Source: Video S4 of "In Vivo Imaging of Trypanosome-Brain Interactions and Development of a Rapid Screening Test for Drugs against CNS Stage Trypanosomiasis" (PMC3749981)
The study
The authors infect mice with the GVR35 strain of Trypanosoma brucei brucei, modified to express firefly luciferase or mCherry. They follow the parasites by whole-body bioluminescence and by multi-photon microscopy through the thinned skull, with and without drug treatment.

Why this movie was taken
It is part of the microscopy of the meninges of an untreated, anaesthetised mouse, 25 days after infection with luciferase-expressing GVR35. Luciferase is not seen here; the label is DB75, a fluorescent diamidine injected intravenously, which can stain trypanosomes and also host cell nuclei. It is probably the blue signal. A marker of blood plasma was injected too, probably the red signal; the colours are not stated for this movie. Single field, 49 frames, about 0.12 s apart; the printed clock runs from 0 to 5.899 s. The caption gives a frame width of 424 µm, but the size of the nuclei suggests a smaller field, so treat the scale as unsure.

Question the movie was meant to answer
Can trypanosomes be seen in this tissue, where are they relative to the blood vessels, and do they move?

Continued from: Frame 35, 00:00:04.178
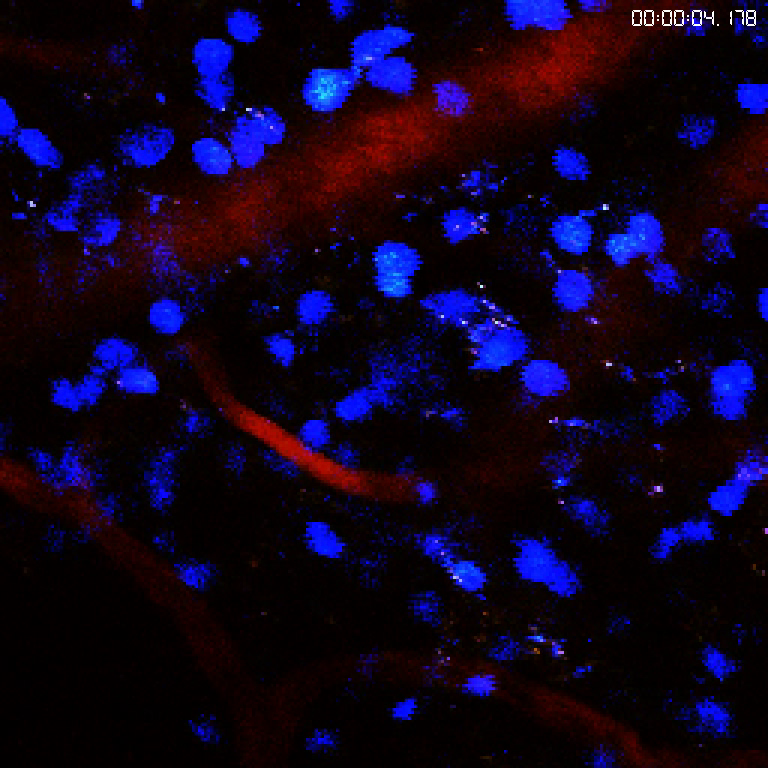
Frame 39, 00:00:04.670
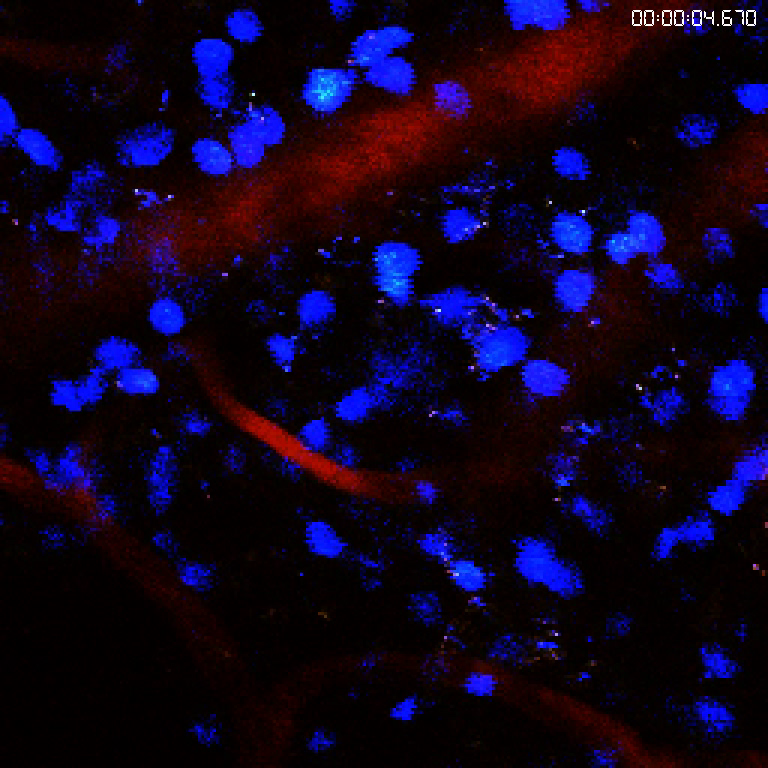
Three parasites run and then slow within this half second. The one that slid from beneath the host nucleus goes nearly half a nuclear width farther, then stops in the tissue. A different one, which had been curling in place between that nucleus and a dimmer one, now sets off: it straightens into a line reaching the dimmer nucleus, and its bright point follows by nearly a nuclear width in about 0.37 s. Assuming a nucleus 6 to 10 µm wide, that is roughly 14 to 24 µm/s, fast swimming for *T. brucei*. There the point slows and specks spread around the nucleus, perhaps because the parasite curls against an obstacle. The third, from beside the paired nucleus, comes to rest at the edge of the large nucleus it was approaching. Each kept its bright point behind, as in swimming flagellar tip first. Two of the three runs end at a host cell, so crowding by cells may limit how far parasites get.

Others stay local. At the wide vessel's blurred end, a parasite again changes from an upright to a flatter, hooked outline. Between that vessel and a host nucleus, a compact patch flattens into a row. Host nuclei hold still, and the capillary shows no clear new gap.

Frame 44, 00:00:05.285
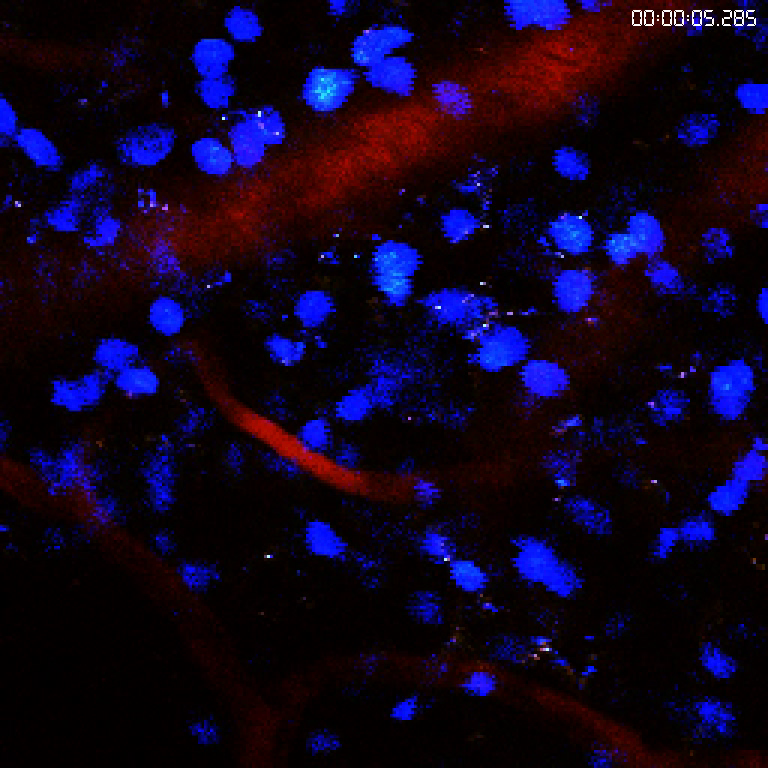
The three swimmers mostly pause, as expected if host cells or matrix block them. The one at the dimmer host nucleus barely moves for about 0.37 s, then its bright point slides round onto that nucleus's outline, about 0.4 of a nuclear width on, so it has found a way past, above or below the cell. The one at the large nucleus's edge waits more than half a second before it begins to shift. The one in open tissue bends on the spot. Specks in the gap between the dimmer nucleus and its larger neighbour form a slanting row; they were there before the swimmer arrived, so they probably belong to another parasite.

Elsewhere parasites bend locally. Between the wide vessel and a host nucleus, a flat row gives way to an upright chain beside that nucleus. At the vessel's blurred end, another row hooks, steepens and closes into a compact loop, which supports repeated bending in one place. Host nuclei hold still throughout, so run and pause both come from the parasites.

Blood keeps flowing: two separate one-frame gaps cross the capillary, and a thin dark streak crosses the wide vessel in the last frame, probably unlabelled cells.

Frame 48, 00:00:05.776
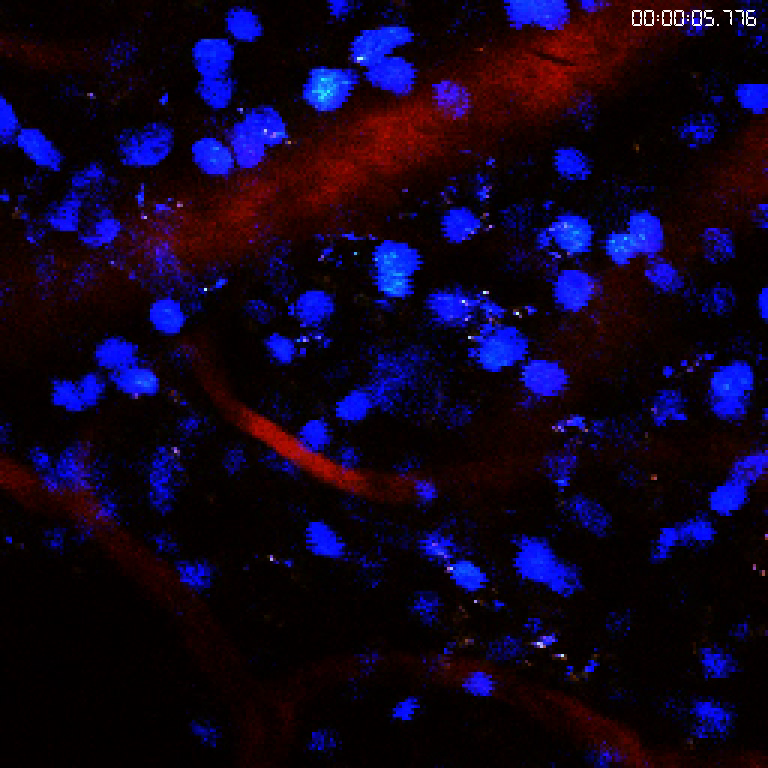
The swimmers make only short moves now. The bright point of the one at the dimmer nucleus stays over that nucleus's outline, and the specks in the neighbouring gap regroup on their own. At the large nucleus below the wide vessel, the waiting parasite slides about half a nuclear width across the nucleus's outline, so it probably passes above or below that cell. Beside the same nucleus, separate specks bend into a hooked arch over the final 0.12 s, as a flexing body or a second one entering the plane would. The upright chain described earlier keeps its bright lower point for about a quarter second, then breaks up, probably because its free part turned out of plane. Other specks draw into a short row beside a smaller nucleus. The host nuclei hold still.

Blood keeps moving too. Dark gaps interrupt the capillary's plasma signal at different positions in three successive frames, and a thin dark streak crosses the wide vessel in the last one, probably an unlabelled cell smeared by scanning. None carries evident DB75 signal, so the activity attributable to parasites remains among the tissue nuclei.

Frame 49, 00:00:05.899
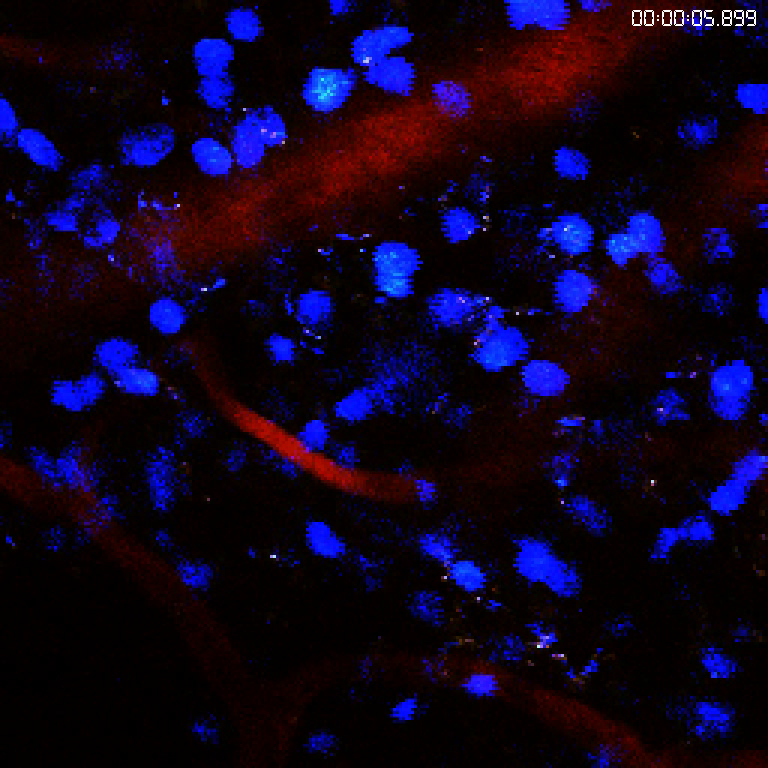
The probable trypanosomes are still flexing as the movie ends, with no new run in this last step. Beside the smaller host nucleus, the short, nearly level row becomes a steeper chain in about 0.12 s, while both adjoining nuclei hold still, as a turning or bending body would. Beyond the round nucleus, a slanting row shrinks to a flatter remnant, and a jagged patch loses much of its length. Those bodies may have tilted out of the optical plane.

The wide vessel's dark streak is gone and the capillary is almost filled with plasma marker again, consistent with blood cells moving on.

Overall, motile bodies consistent with trypanosomes appear among the meningeal nuclei, apparently outside the vessels. Most bend locally, but at least six made short runs of about one to two nuclear widths. No speck with signal in several channels stayed fixed outside the nuclei throughout, so host granules contribute little; these are more likely parasite nuclei or kinetoplasts. A single plane still cannot settle every identity or exclude parasites in the blood.

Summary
The meninges at day 25 combine perfused vessels with tissue crowded by host nuclei, probably including infiltrating leukocytes. Slender DB75-positive bodies, very probably trypanosomes, move among these nuclei from 0 to 5.899 s while the nuclei hold still. Most bend or roll within the same pockets, but at least six also travel about one to two nuclear widths, starting and stopping independently.

One crosses the outline of the wide vessel between 0 and about 2.0 s. Another leaves the round nucleus near the capillary and swims to the wide vessel by 2.458 s, and a third leaves an elongated nucleus across the vessel between 2.1 and 3.1 s. Three more run between about 3.2 and 4.67 s: one out from beneath a host nucleus, one to the edge of a large nucleus, one to a dimmer nucleus. In each the bright point, perhaps the kinetoplast, trails. If nuclei are 6 to 10 µm wide, sustained runs average roughly 7 to 16 µm/s, with bursts near 20. Blood keeps flowing: brief dark gaps, probably blood cells, cross the capillary throughout, for example at about 1.0, 2.9, 4.1 and 5.4–5.7 s. Bright streaks of unknown identity cross the wide vessel at 1.720 s and, more faintly, about 3.3 s.

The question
Largely yes. Trypanosomes are seen as moving bodies: they rearrange around fixed nuclei far too fast for crawling leukocytes, and a companion movie from a drug-treated mouse, with host nuclei also labelled, shows almost no moving specks (about 0.2 per frame by the same measure, against 56 here). In other work, movement identifies DB75-labelled meningeal trypanosomes, and DB75 did not affect it over up to 3 h (PMC4400075). They lie mainly in the tissue spaces. The one over the wide vessel moves too slowly for its blood, so it is probably beside, above or below the stream. No parasite is identified in the blood, but the streaks mean none can be excluded. One plane and fragmentation by scanning prevent a count.

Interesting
1. Runs are short, and two ended at host nuclei. In other work, dural trypanosomes stay mainly within localities less than 30 µm across, with occasional longer jumps (PMC4400075). Crowding by cells or matrix may set these bounds. The stops are clear; the cause is a guess. Fast volumetric imaging with labelled collagen and leukocytes would test it.

2. The bright point trailed in six runs but led in one, at about 1.4–2.1 s beside a strongly labelled nucleus. That cell may have been backing up, as about half of persistent swimmers do in narrow pillar arrays or collagen in other work (PMC3499580). Confidence is moderate for the order, low for the polarity. A kinetoplast or flagellar-tip marker would decide.

3. Many moving specks give signal in several channels, while no such speck stays fixed outside the nuclei. They are probably parasite organelles, since DB75-labelled trypanosome nuclei and kinetoplasts can fluoresce at long wavelengths (PMC4400075). Why some do and others do not is unknown; pH is one suggestion there. Spectral imaging of parasites expressing a separate marker and a pH reporter would test it.

